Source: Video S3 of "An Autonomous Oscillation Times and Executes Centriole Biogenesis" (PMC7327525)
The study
The authors film the kinase Plk4 at centrioles in living syncytial Drosophila embryos, where many centrioles share one cytoplasm, and test how its behaviour relates to centriole duplication and to the cell-cycle oscillator.

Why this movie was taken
It tests the effect of perturbing the cell-cycle oscillator. The embryo has two copies of Plk4-mNeonGreen (own promoter, Plk4 mutant background; shown in grey). It was injected at about nuclear cycle 8 with dsRNA against cyclins A, B and B3, about 30-40 min before the movie starts (labelled "Late" injection). Both panels show this embryo and the same Plk4 signal: left, maximum projection of slices with centrioles in focus, where the bright dots are centriolar Plk4; right, slices with nuclei in focus. There is no separate nuclear marker; nuclear envelope breakdown is judged by cytosolic fluorescence entering nuclei. Spinning-disk confocal, bleach-corrected, no background subtraction. Methods give one stack per 30 s; printed clock 0 to 45 min (min:sec). Scale bar 15 µm.

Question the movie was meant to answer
What do the centrioles, their Plk4 signal and the nuclei do over time after mitotic cyclin depletion?

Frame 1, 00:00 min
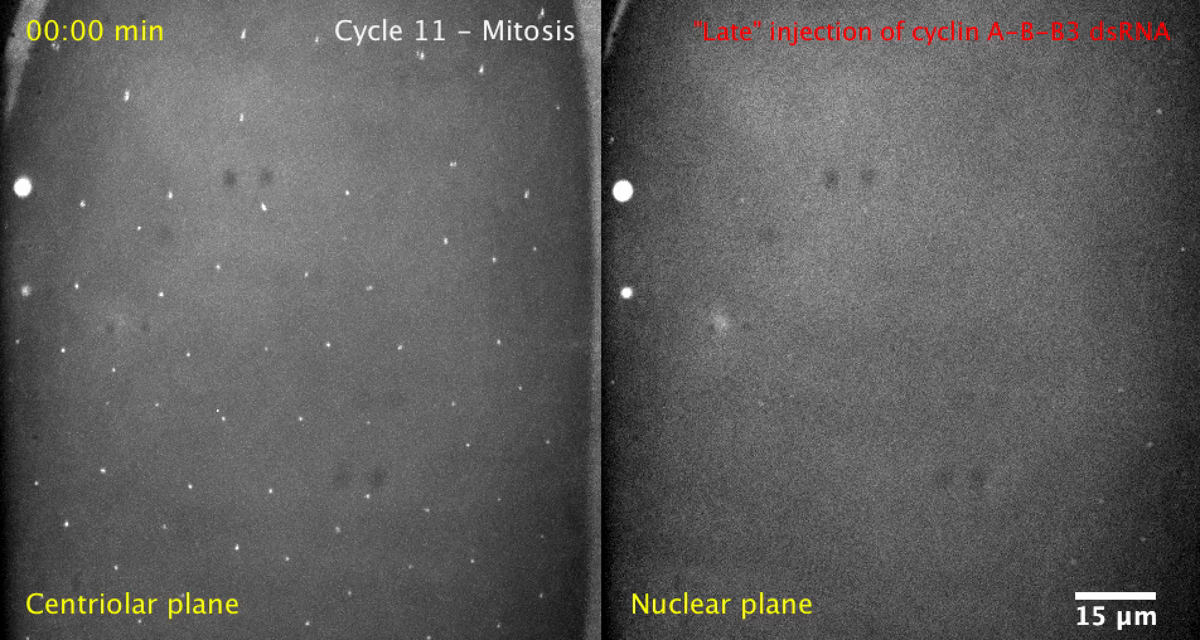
This syncytial embryo holds many nuclei and centrosomes in one shared cytoplasm, so they pass through rapid, near-synchronous S-M cycles with almost no gap phases. In normal embryos, Cdk1 bound to cyclins A, B and B3 drives nuclear envelope breakdown and spindle assembly, and cyclin destruction allows exit. Each mother centriole normally builds one daughter per cycle during S phase. Plk4 starts that assembly, and its amount at centrioles rises and falls once per cycle. The dsRNA blocks new mitotic cyclin synthesis, so the experiment asks whether Plk4 recruitment and centriole duplication need the Cdk1-cyclin oscillator or can continue when it fails.

At the start the embryo is in mitosis of cycle 11, as labelled. The nuclear slices support this: no dark, Plk4-excluding nuclei stand out from the even cytosolic haze, as expected once the envelopes have opened and cytosolic Plk4-mNeonGreen has flooded in. Enough cyclin therefore probably remained, despite the earlier injection, to enter this mitosis. Plk4 marks compact dots spread across the cortex, mostly well separated, probably lying at spindle poles, although the spindles are unlabelled. A mother and its daughter would merge into one dot at this resolution, so dot number does not yet report duplication.

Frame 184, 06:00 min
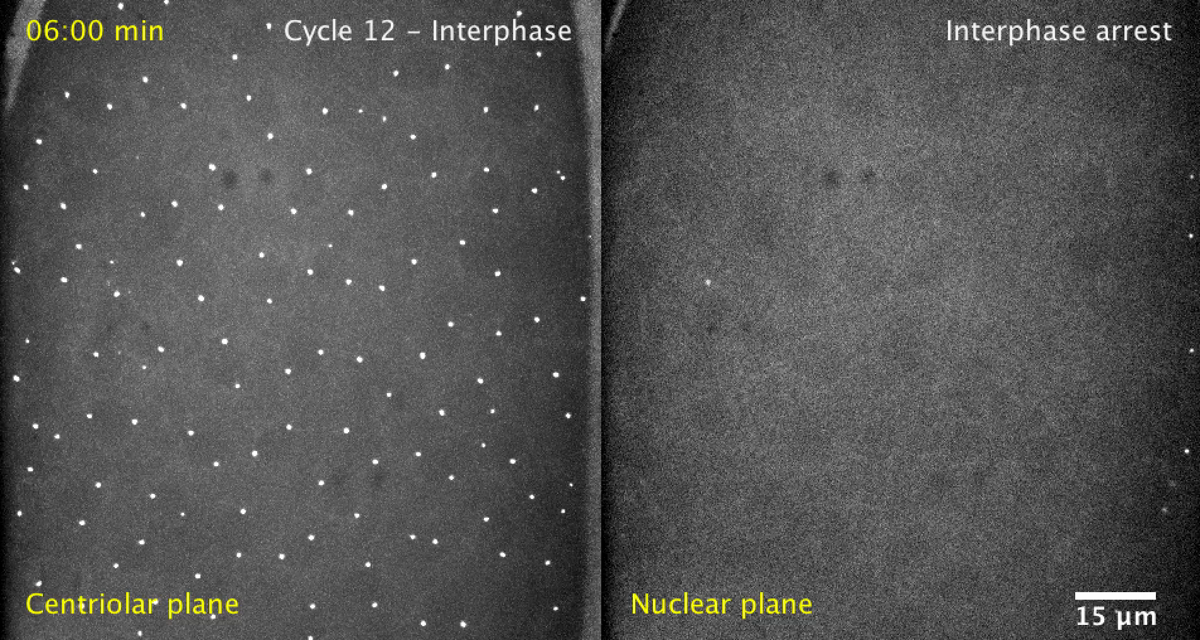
The embryo completes mitosis and enters cycle 12 interphase (labelled from 03:00), so enough Cdk1-cyclin activity had remained to run this division. The paired centrioles at each former pole come apart while mitosis is still ending: most poles hold two dots by 01:30 and nearly all by 02:00, and by 04:00 the partners have spread into an evenly spaced array with roughly twice as many dots. This is most simply mother-daughter separation of centrioles built in the previous cycle, which frees each to template a new daughter, and not yet new duplication. Microtubule motors probably drive the partners apart, as in normal embryos.

Plk4 also climbs at the centrioles, starting in mitosis and reaching its highest level around 06:00, consistent with the recruitment that normally begins in mitosis and peaks in early S phase; daughter assembly itself cannot be seen. The nuclear slices show only small, vague darker patches by 06:00, so re-formed nuclei are just beginning to stand out. The authors label interphase arrest from 04:00, but so far this looks like ordinary interphase; only a missed next mitosis would show the arrest.

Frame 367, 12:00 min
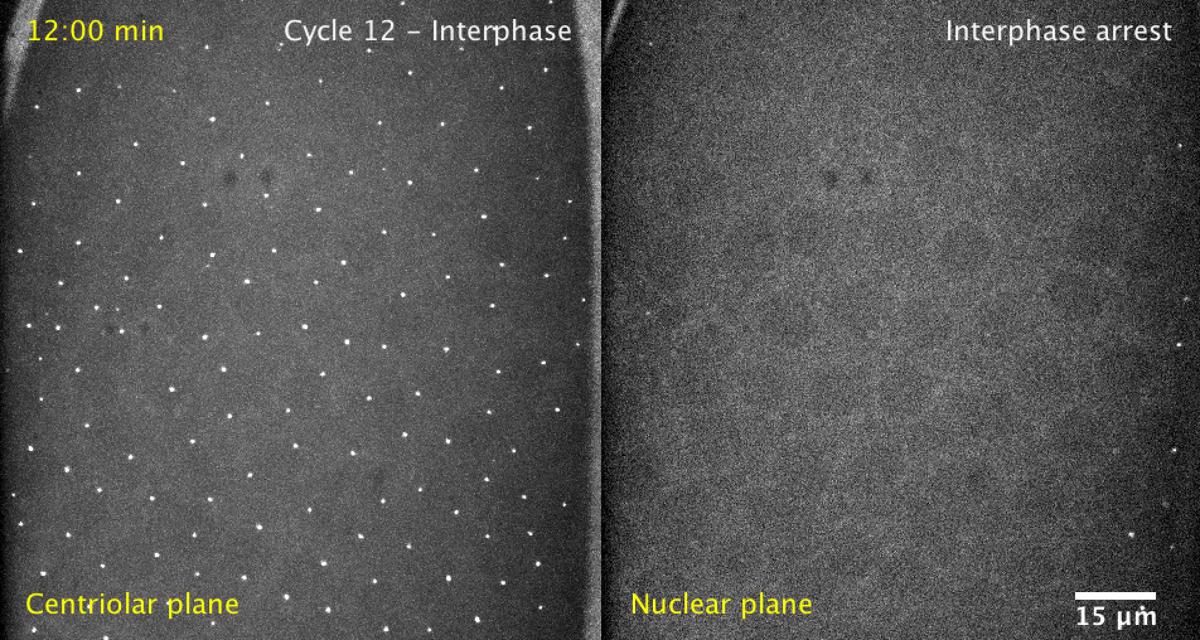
Centriolar Plk4 passes its peak and falls while the embryo stays in interphase, as after a normal round of daughter assembly, but the fall is only partial. The centrioles keep bright Plk4 until about 07:30, then dim steadily to a level about a third below the peak by 12:00; nearly nine in ten of those followed become dimmer. In an untreated companion embryo Plk4 falls by about three quarters before cycle 12 mitosis, so some recruitment or retention persists here (the brightest dots are saturated in both, so both falls are underestimates). The cytosolic haze changes little, so bleaching alone is an unlikely cause. Earlier work suggests that Plk4 limits its own stay: as it phosphorylates itself and its centriolar receptor Asterless, binding weakens. That may act here, but the movie cannot test it.

The nuclei now show as faint, regularly spaced discs about 8-9 µm across that exclude Plk4, clear from about 08:00-10:00, so their envelopes are closed and mitosis has not begun. The centrioles remain mostly single and similar in number, as expected if any new daughters are still engaged beside their mothers. Nine minutes of interphase is already a little longer than the seven minutes in the untreated embryo, so a delay is likely, though one embryo's timing does not prove arrest.

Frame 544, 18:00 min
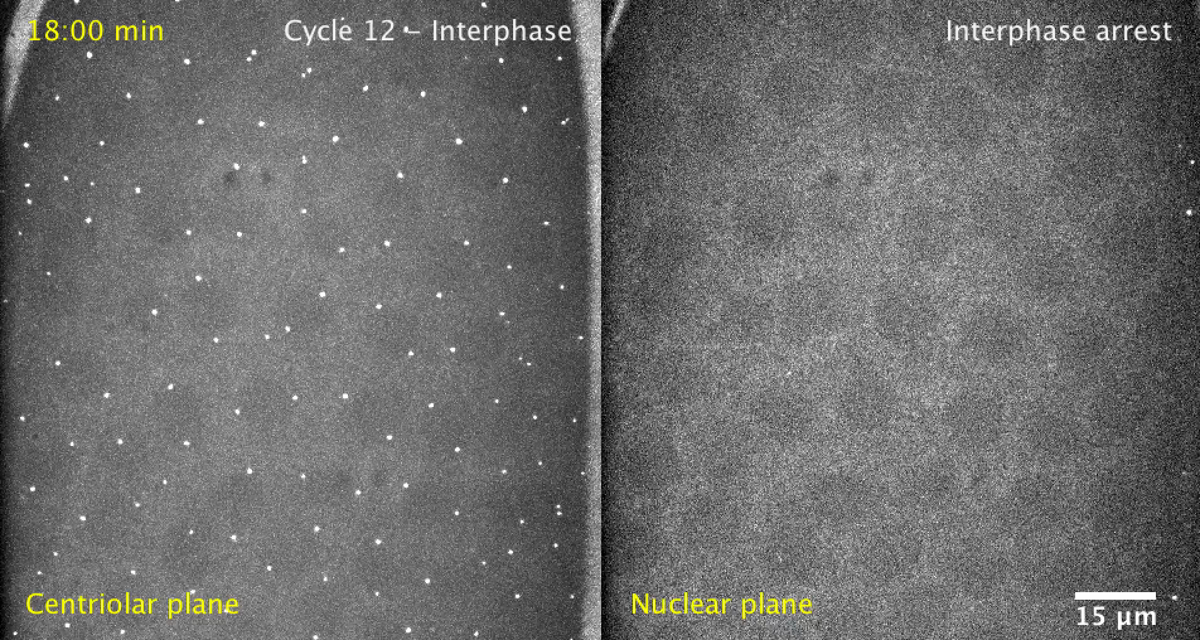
The embryo has now missed its expected mitosis, which makes the interphase arrest convincing. About 15 minutes after the labelled start of interphase, twice the seven minutes of cycle 12 interphase in the untreated companion embryo, the nuclei still exclude Plk4. Their discs grow from about 9 to 10 µm across rather than filling with cytosolic signal, so the envelopes remain closed; continued nuclear import is a likely cause. Most likely the inherited cyclins are spent and too little new cyclin accumulates for Cdk1 to trigger envelope breakdown.

The shared cytoplasm flows along the embryo's long axis, carrying one end of the visible array about 30 µm and the other about 10 µm. This stretches the array, so nuclei and centrioles become sparser without being lost.

Centriolar Plk4 does not disappear, but neither does it clearly rise: it stays on a low plateau, lowest around 16:30, with only a slight upturn by 18:00. The haze brightens over the same time, so this gives no firm sign yet of renewed recruitment. Most centrioles remain single, with very few close pairs by 18:00, so a second separation is not yet established.

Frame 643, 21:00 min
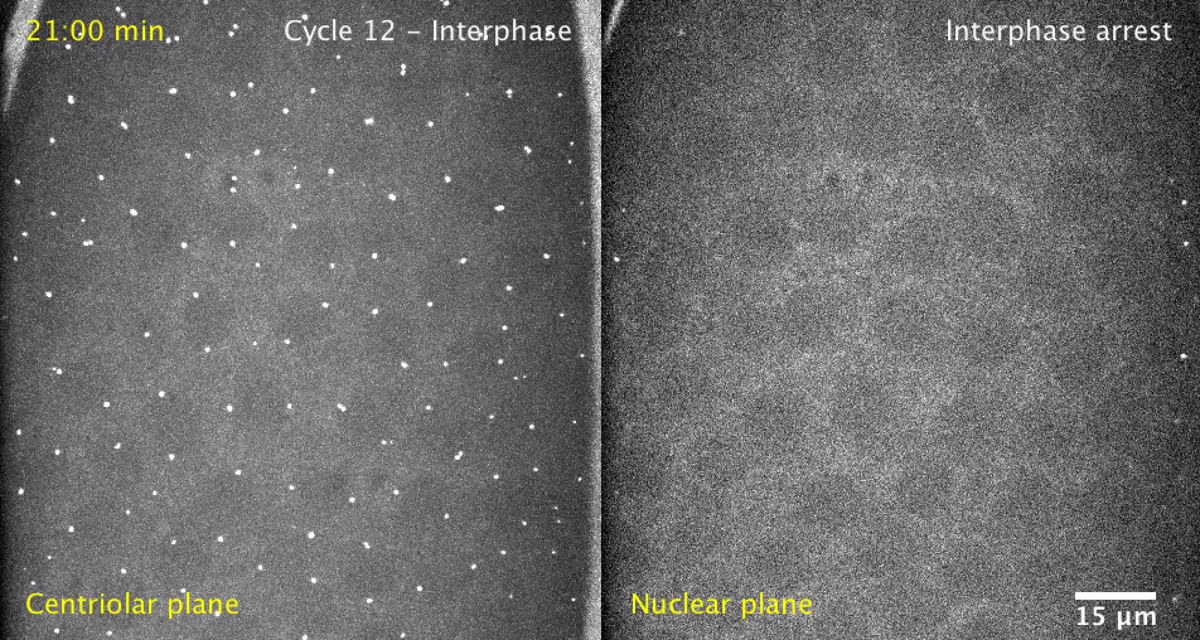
The centrioles appear to be entering a second Plk4 cycle while the nuclei stay in interphase, which strengthens the earlier hint of renewed recruitment. By 21:00 many Plk4 dots are brighter and larger than at 18:00, and several have become elongated or resolved into tight pairs. The dots that double stay in place within the spaced array, so daughters coming away from their mothers is now more likely than neighbours drifting together. Part of the brightening could come from Plk4 loading onto both partners within one blurred dot. Most centrioles are still single, so separation is only beginning and is not tightly synchronous.

The nuclei still exclude Plk4 as dark discs, though their edges are less distinct at 21:00, probably from focus or noise. No envelope breakdown precedes the pairing. Disengagement normally accompanies mitotic exit, so these centrioles probably use activity that persists without a full Cdk1-cyclin cycle, perhaps Polo; this movie cannot identify it.

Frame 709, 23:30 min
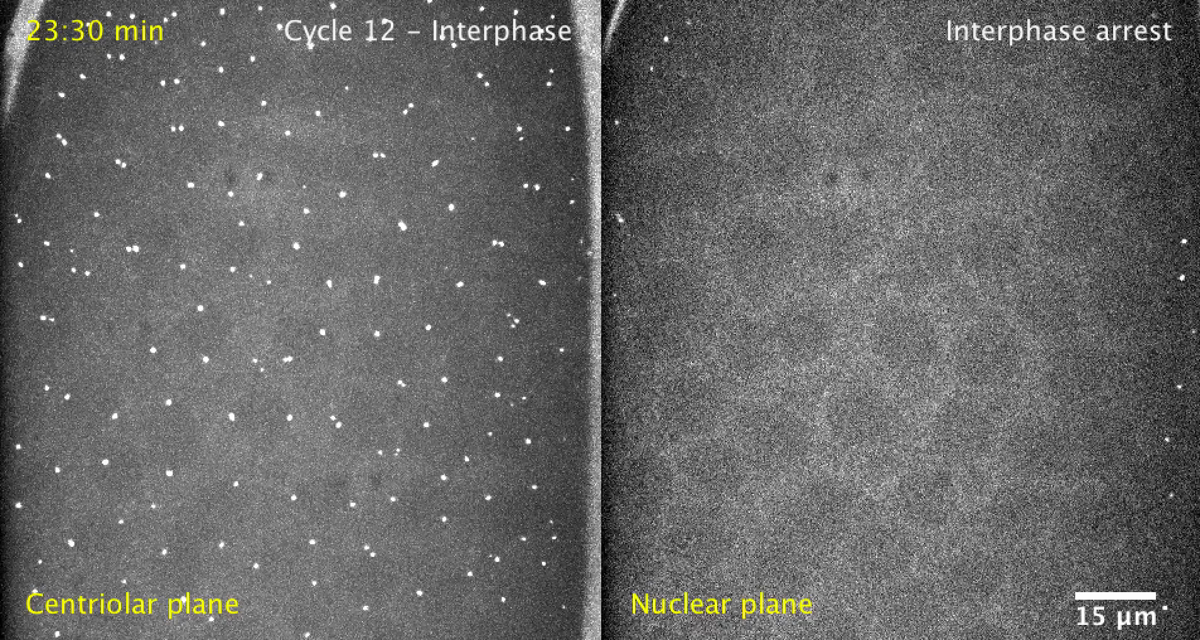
More centrioles are now separating into pairs while the nuclei stay in interphase, so a daughter can evidently come away from its mother without a preceding mitosis. By 23:30 many sites that were single or merely elongated at 21:00 hold two distinct Plk4 dots, roughly 1-2 µm apart, at spacings much shorter than those between neighbouring centrosomes. Because the earlier pairs had already spread apart by 04:00, the new partners are most simply daughters built during this interphase. This strengthens the case that duplication occurred, and their separation should free both centrioles for another round.

Both partners often carry bright Plk4, suggesting that daughters are recruiting it too, but many centrioles remain single. Separation is therefore staggered across the shared cytoplasm, perhaps because a weak cell-cycle oscillator no longer sharpens its timing.

The nuclei again show as dark discs that exclude Plk4, so their blurrier edges at 21:00 were probably focus or noise rather than envelope breakdown.

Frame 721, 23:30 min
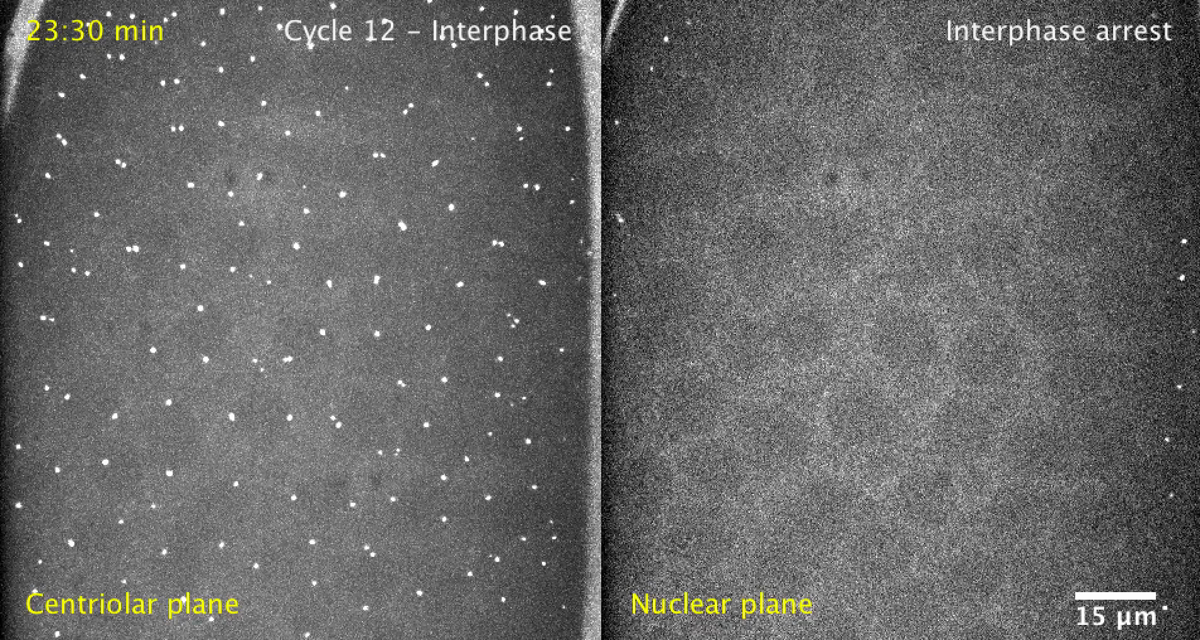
No biological time passes here: the printed clock stays at 23:30, and the movie simply holds the same moment. The centrioles keep the same positions, pairings and Plk4 brightness, and the nuclei remain the same Plk4-excluding discs, so this shows neither a pause in centriole separation nor stability of the arrest.

The held view does confirm the state already described. Centrioles that have separated into close pairs share the cytoplasm with others that are still single, while the nuclei around them still exclude Plk4 and so have closed envelopes. Centriole separation has therefore gone ahead without nuclear envelope breakdown, but unevenly across the embryo. Whether the remaining single centrioles also split, and whether the new partners go through their own rise and fall of Plk4, can only be judged once the clock moves on.

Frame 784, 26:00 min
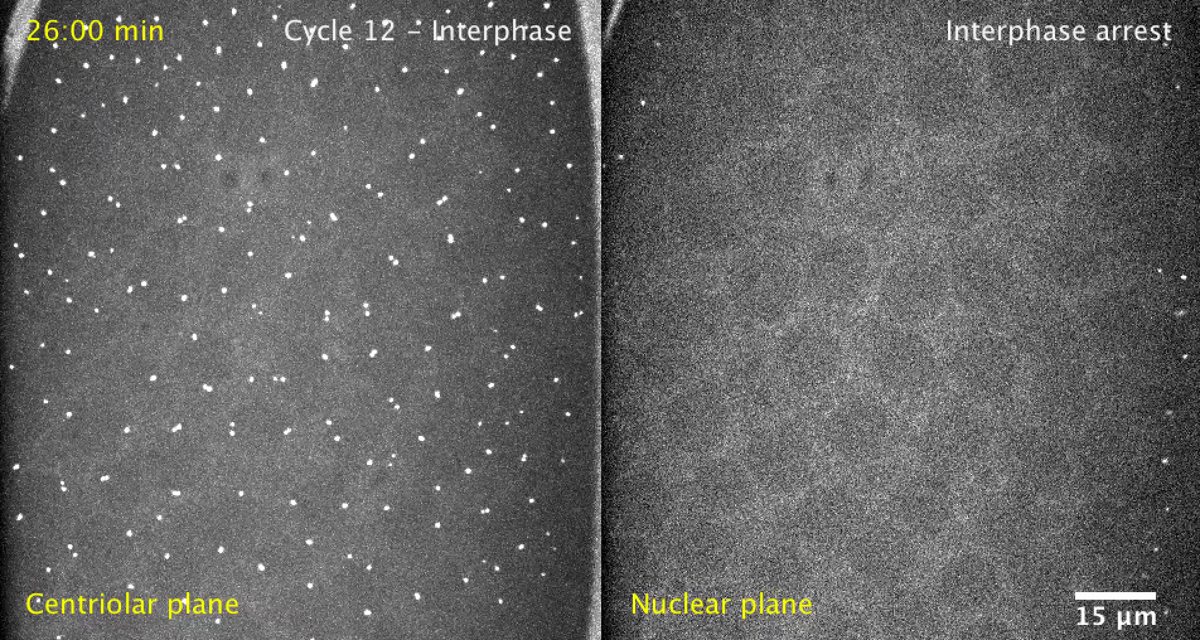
The centrioles continue to separate without mitosis, so their number is now rising while the nuclei do not divide. Between 23:30 and 26:00 the dots in the same area go from about 118 to 148; more sites hold two Plk4 dots, and partners that had already opened gain about 2 µm. This supports the view that daughters built during this interphase have disengaged and are becoming independent centrosomes. Motors acting on microtubules probably push or pull them apart, as after the last mitosis, but here the spreading is slower and patchier, with tight pairs and apparent singles still mixed together. Part of the crowding has another cause: the cytoplasm flows along the embryo's long axis, carrying centrioles about 2-8 µm depending on position and squeezing the array.

Both members of many pairs carry clear Plk4, though often unequally, so the daughters have probably acquired their own Plk4-binding sites. The average dot keeps its brightness, and the brightest dots gain slightly, although many have just been divided between two partners. Total Plk4 on centrioles therefore still rises, as expected if recruitment continues on mothers and daughters alike.

The nuclei remain large, closely packed discs that exclude Plk4, without envelope breakdown, about 23 minutes after the labelled start of interphase.

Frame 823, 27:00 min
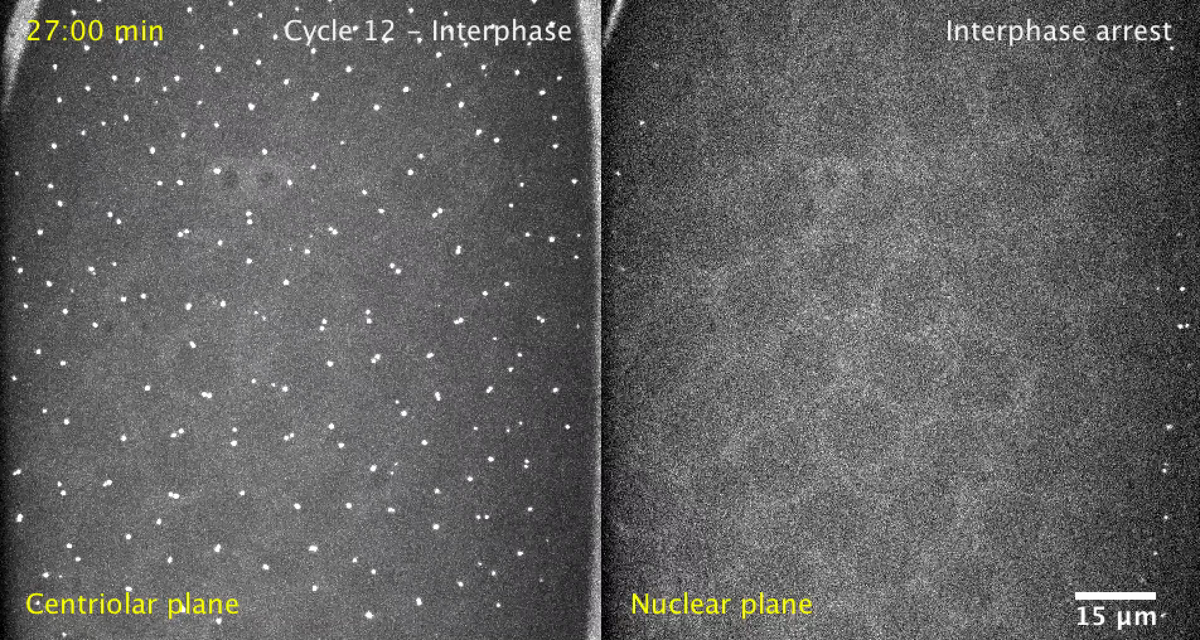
The embryo stays arrested in interphase while its centrioles go on separating at a steady pace. The dots in the same area rise from about 148 to 158 in this minute, while the nuclei hardly change in number. Pairs already 2-3.5 µm apart widen by roughly a micrometre, whereas the tightest pairs gain less than half a micrometre and some centrioles still appear single. Separation thus remains gradual and uneven, and no sudden wave of splitting sweeps through the shared cytoplasm. Much of the other movement is a drift of neighbouring centrioles together, so it does not count as separation.

Both partners in most pairs keep their Plk4. The average dot holds its brightness even as dots multiply, so the Plk4 recruited across the whole array is still high and near its second maximum. Whether the freed centrioles use it to build daughters cannot be seen. The nuclei still exclude Plk4 as large discs, so their envelopes remain closed about 24 minutes after the labelled start of interphase, consistent with too little Cdk1-cyclin activity to enter mitosis.

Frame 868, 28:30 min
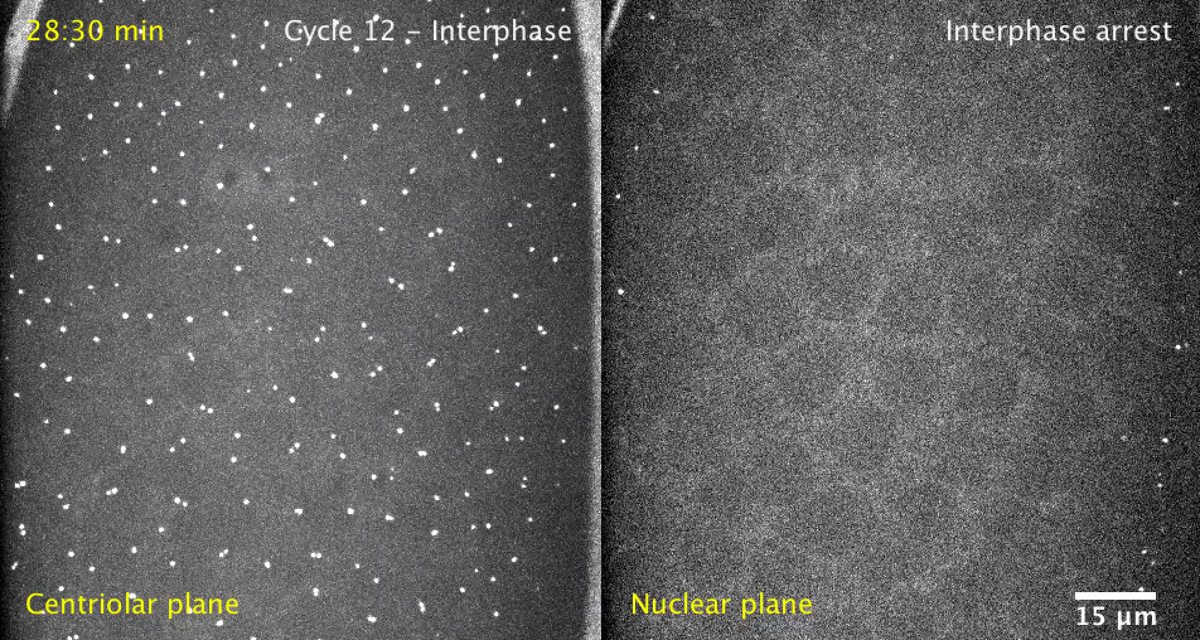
The paired centrioles keep drifting apart in the arrested cytoplasm, and more sites split, about 25 minutes after the labelled start of interphase. The dots in the same area rise from about 158 to 173 over these 90 seconds. Most pairs that were tight at 27:00 are wider by roughly half to one micrometre at 28:30, beyond the shift they share with their neighbours. Other sites remain close pairs or single dots, and a few singles now look slightly elongated, perhaps daughters beginning to come away. Neighbouring centrioles thus still differ in timing, so local differences between them, such as in daughter maturity or microtubule pulling, probably matter alongside any shared cytoplasmic signal.

Both partners in most widening pairs retain Plk4. The average dot is as bright as at 27:00 and clearly brighter than on the low plateau before the pairs appeared, so this second phase of Plk4 recruitment is at its high point while its centrioles are still separating.

The nuclei still exclude Plk4 as large discs bordered by brighter cytoplasm, so their envelopes remain closed and the centrioles continue to separate without mitosis.

